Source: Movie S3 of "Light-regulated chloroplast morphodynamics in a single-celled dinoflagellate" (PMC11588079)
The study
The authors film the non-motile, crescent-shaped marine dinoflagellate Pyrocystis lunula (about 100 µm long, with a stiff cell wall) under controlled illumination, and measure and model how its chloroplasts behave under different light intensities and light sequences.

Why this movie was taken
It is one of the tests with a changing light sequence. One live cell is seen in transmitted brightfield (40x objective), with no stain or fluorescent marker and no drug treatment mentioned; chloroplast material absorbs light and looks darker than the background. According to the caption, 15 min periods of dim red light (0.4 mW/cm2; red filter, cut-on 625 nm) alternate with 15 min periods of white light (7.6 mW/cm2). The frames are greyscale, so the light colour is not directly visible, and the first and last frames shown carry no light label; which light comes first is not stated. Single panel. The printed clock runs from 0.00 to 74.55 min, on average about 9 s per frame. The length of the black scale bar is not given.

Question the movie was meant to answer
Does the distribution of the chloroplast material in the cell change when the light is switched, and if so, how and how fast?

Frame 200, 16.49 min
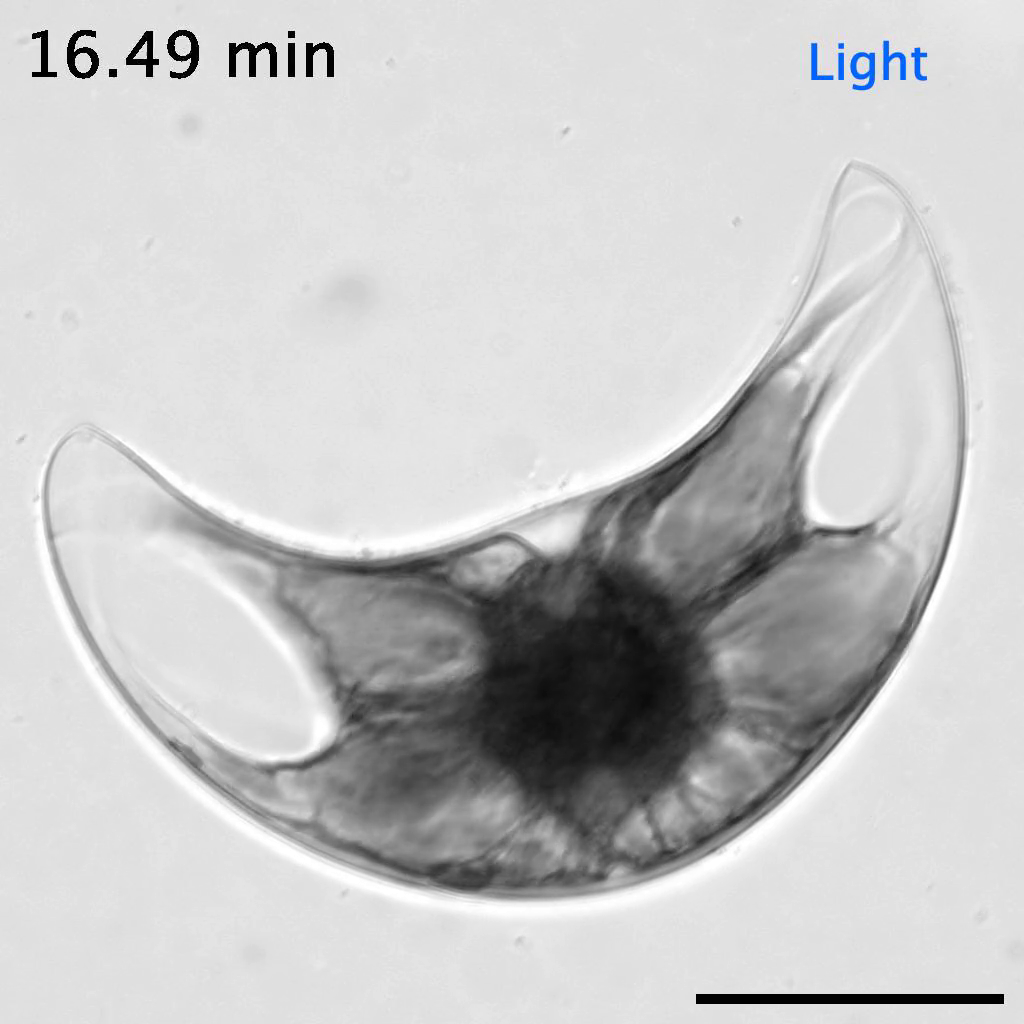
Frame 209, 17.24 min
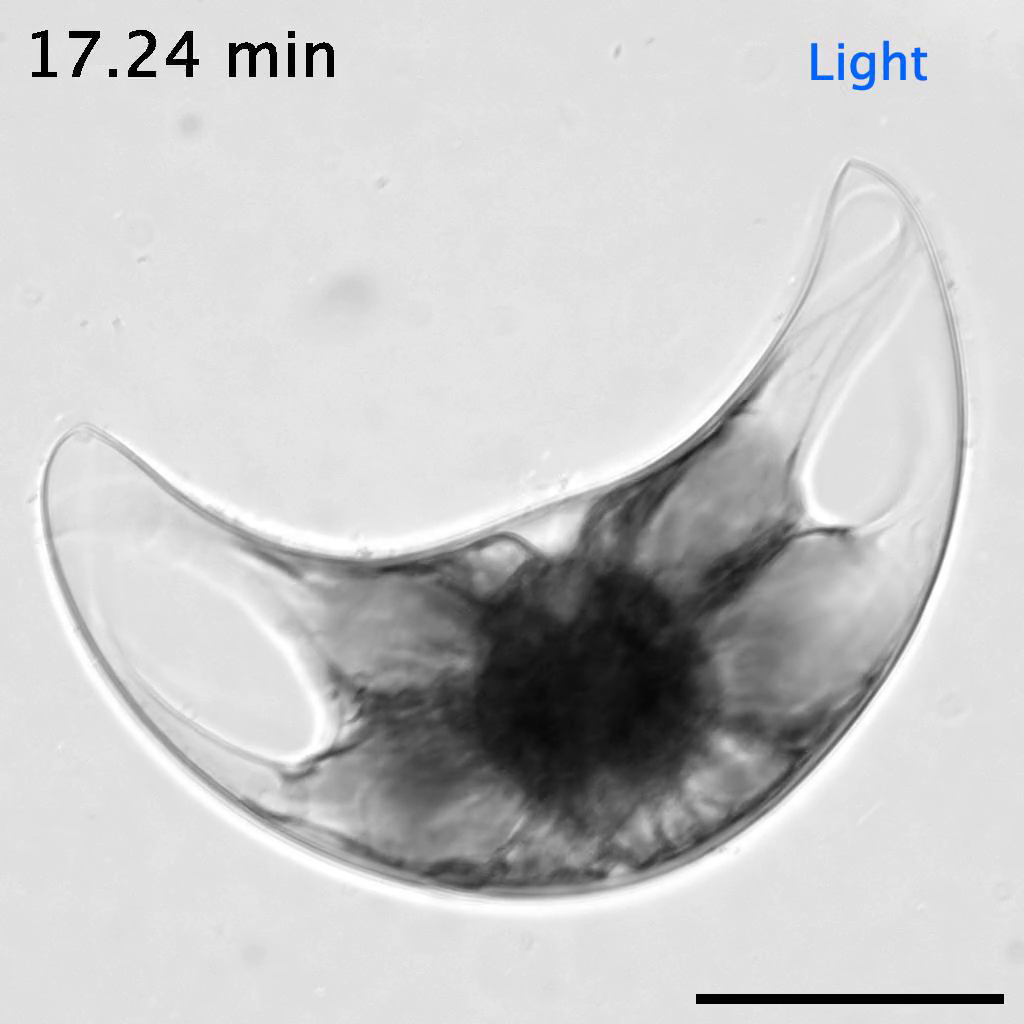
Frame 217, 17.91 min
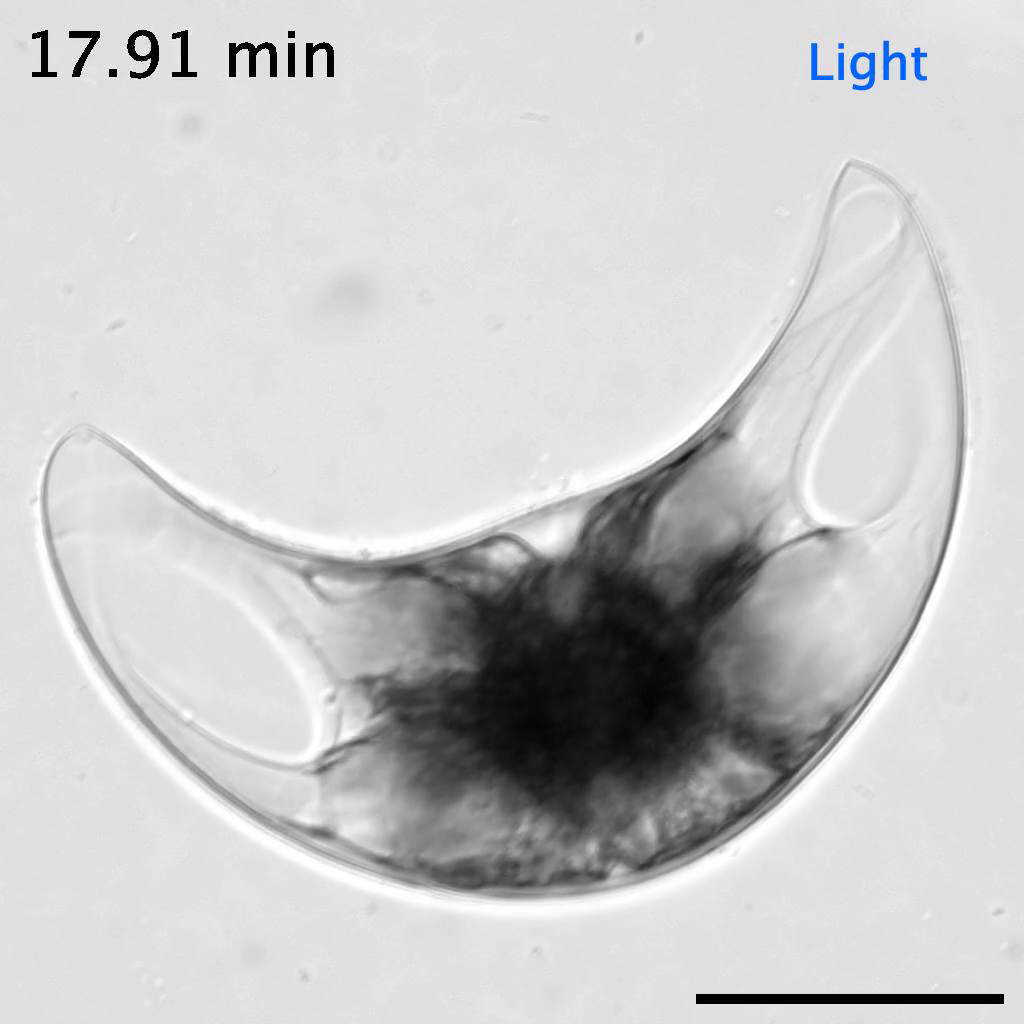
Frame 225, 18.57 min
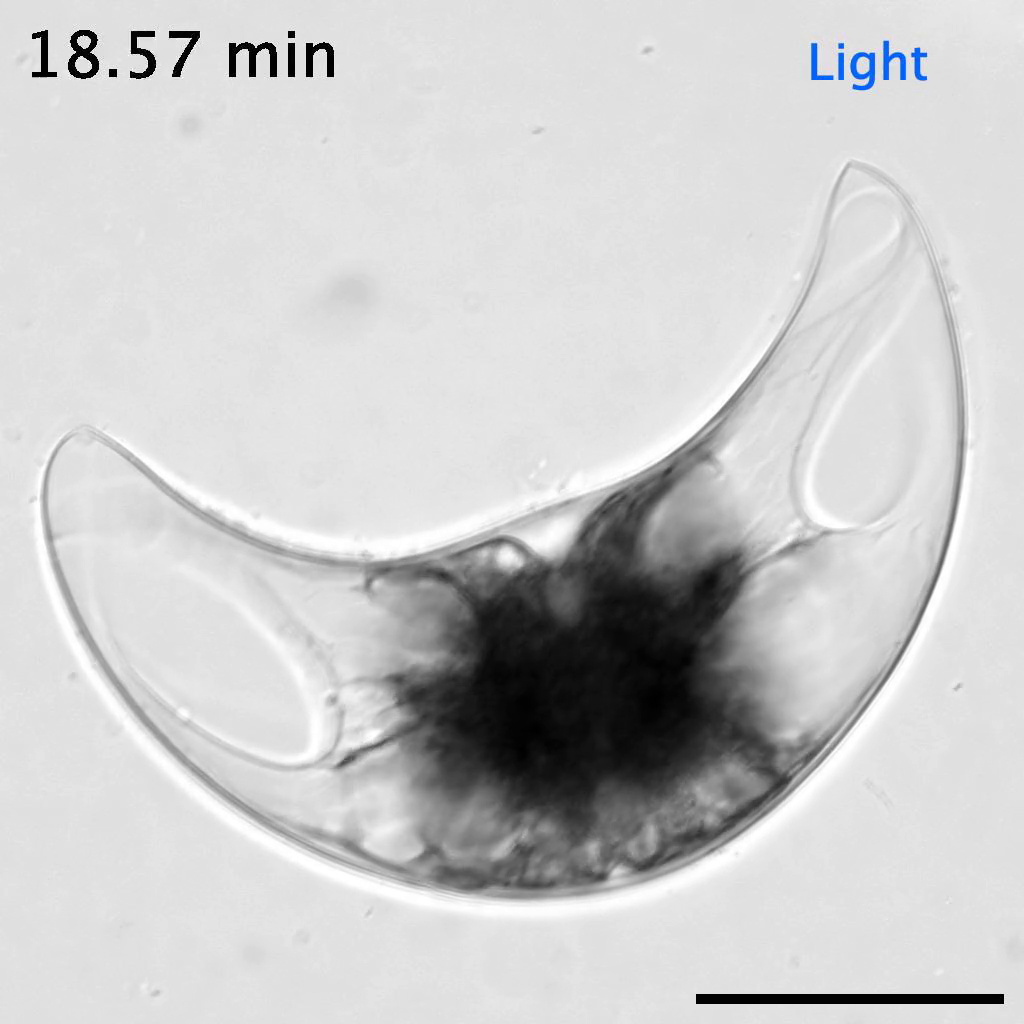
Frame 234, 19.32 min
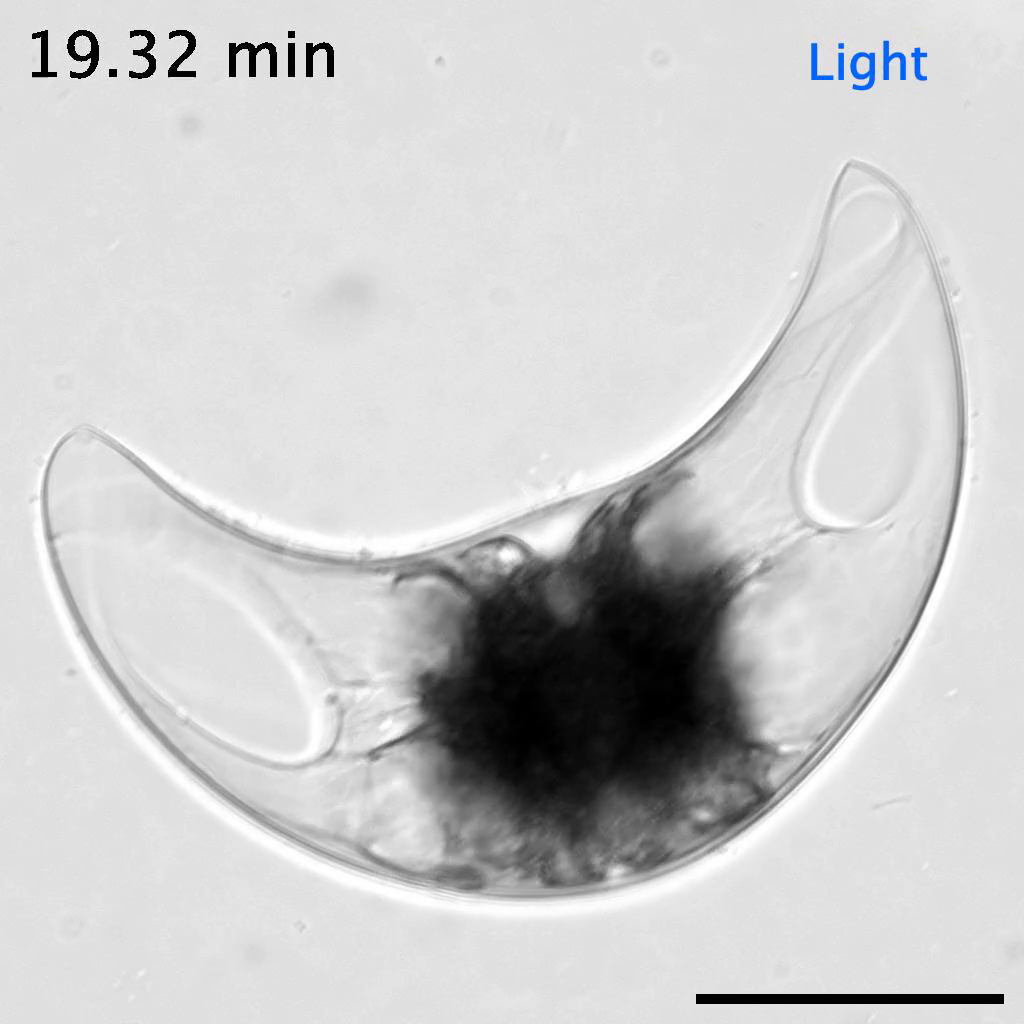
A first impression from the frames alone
Plastids slide off a scaffold that stays in place, instead of the whole cytoplasmic network shrinking. At 17.24-17.66 min a dark bundle condenses part-way along the strand toward the narrower horn and then merges inward. A thin thread stays attached at the edge of the clear space, and that attachment point hardly moves. Pale outlines of both clear spaces and many threads also persist. Inference: the plastid-bearing network and a second, plastid-free scaffold (vacuolar membrane, cytoplasm or cytoskeleton) are mechanically separable. The chloroplast network could contract as a coherent object while sliding through a fixed frame.

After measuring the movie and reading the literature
Chloroplasts withdraw but pale outlines stay behind
When bright light makes this alga pull its chloroplasts into the middle of the cell, the outlines of two clear spaces stay almost where they were and thin pale threads remain, so not everything in the emptied horns is dragged inward with the green material.

What these movies cannot decide comes first. Nothing labels membrane or cytoskeleton, and plastid hides the key thread before it is uncovered. That chloroplasts slide along a pre-existing scaffold is therefore inferred.

In bright light Pyrocystis lunula gathers its chloroplast network around the cell centre. Does everything in the horns shrink inward, or is something left? In Movie S3 something is left. From before the light to frame 249, the rims of both clear spaces (2 of 2, one cell) moved no more than about 6 px, partly by slow drift of the cell. The dark plastid front on the strand beside one of them retreated about 100 px between frames 209 and 249. Objects outside the cell moved under 0.5 px. The narrower rim's pattern matches its later position well above chance even before retraction; the broader rim does so clearly only from about frame 217.

On one strand, the point where a thread meets the rim stayed within 8 px once visible, while the plastid network's fork left it and moved inward, as read by eye. This is a single event.

Several measurements limit the reading. The thread is still partly pigmented at 17-19 min, bows by 6.5 px, and does not lie on the earlier dark line. It may be a tether drawn out during retraction. The tipward rim moved and changed shape after frame 249. Nor does the plastid network move as one rigid object: streaks move at different rates, as the paper's node speeds also imply.

In Movie S1 both other cells that emptied a horn keep a pale pattern that stays in register afterwards, with cell wall excluded. With S3 that makes 3 of 3. In those two cells I could not show that the pattern was there before retraction. Movies S5 and S6 show chlorophyll only; S5 leaves none in the emptied horns.

The best explanation is that plastid tubules withdraw along vacuole-like boundaries, and probably thin strands, that remain. The boundaries are fairly secure for one cell; the thread is about even.

The source paper pictures these remains in Figs 1A and S2 without comment. It writes of cytoplasmic strands moving inward along their original paths, perhaps on actin and microtubules, and shows that actin is needed. What is new is only the distinction between plastid and remaining frame, with a first measurement. Chloroplasts moving on persistent tracks are known in plants, and older Pyrocystis papers could not be read. Filming a tonoplast or actin label with chlorophyll would settle it.

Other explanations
1. The thread is a tether drawn out during retraction. For: unseen before, pigmented at first, off the earlier dark line, bows then straightens. Against: ends on a stationary rim junction and stays over 10 min. About 40-45% for this thread; it does not explain rims present before light.
2. Only the vacuole boundary stays while all strands move inward with the plastid, and new threads appear. For: the rims are the only structures shown in place beforehand. Against: the junction holds once visible. About 20%; overlaps with rival 1.
3. The whole cytoplasmic network, boundaries included, shrinks. Against: rims and junction do not follow the front. About 5%.
4. Residual lines are wall or out-of-focus features. For: refractive contrast; two of my first S1 boxes contained wall. Against: the match holds with wall excluded, and the tipward rim later deforms differently from the wall. About 7%.
5. Drift, focus or light-switch artefact. Drift under 0.5 px; the switch at f182 precedes the event. About 3%.

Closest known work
Nearest opened: PMC11588079 (the source). Same: plastid strands withdraw along their starting paths, forks move, actin is needed, and its pictures show the pale remains. Different: it does not distinguish the plastid network from a remaining frame or measure the frame. What is left as new is only that distinction and the measurement: rims stationary in one cell, pale pattern stationary after emptying in three. PMC2702303 (opened, passages): tobacco actin bundles serve as tracks for light-driven chloroplast movement and reorganise in strong light; same principle of plastids moving on another structure, but separate chloroplasts in a plant. PMC12086157 (abstract only): Chara, stationary chloroplast files over moving endoplasm; plastid and cytoplasm move separately but in the reverse sense. PMC5815851 (abstract only): stromules along microtubules with actin anchors. The older Pyrocystis papers (source refs 39, 45, 46) were not found in the searches and not read; they may already describe this.

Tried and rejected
Phase correlation inside the cell: weak matches, not used. Templates along smooth edges slide freely: wall_R drifts along y, the left-wall template jumps, and R_rim_left reaches the -16 search limit along y by f340; only perpendicular positions and the junction were used. My first S1 correlations included cell wall; replaced by wall-free boxes, which removed the apparent pre-retraction match in S1. Control: the dark core gave poor matches over the same frames (0.35-0.50 at f182-217), so the method does report change. Earlier front value of 167 px from f200 withdrawn because the threshold was unstable there. Re-use of the thread on recovery: unclear, spread 12-30 px at frames 405, 412, 427, 455 and 498; no claim made.

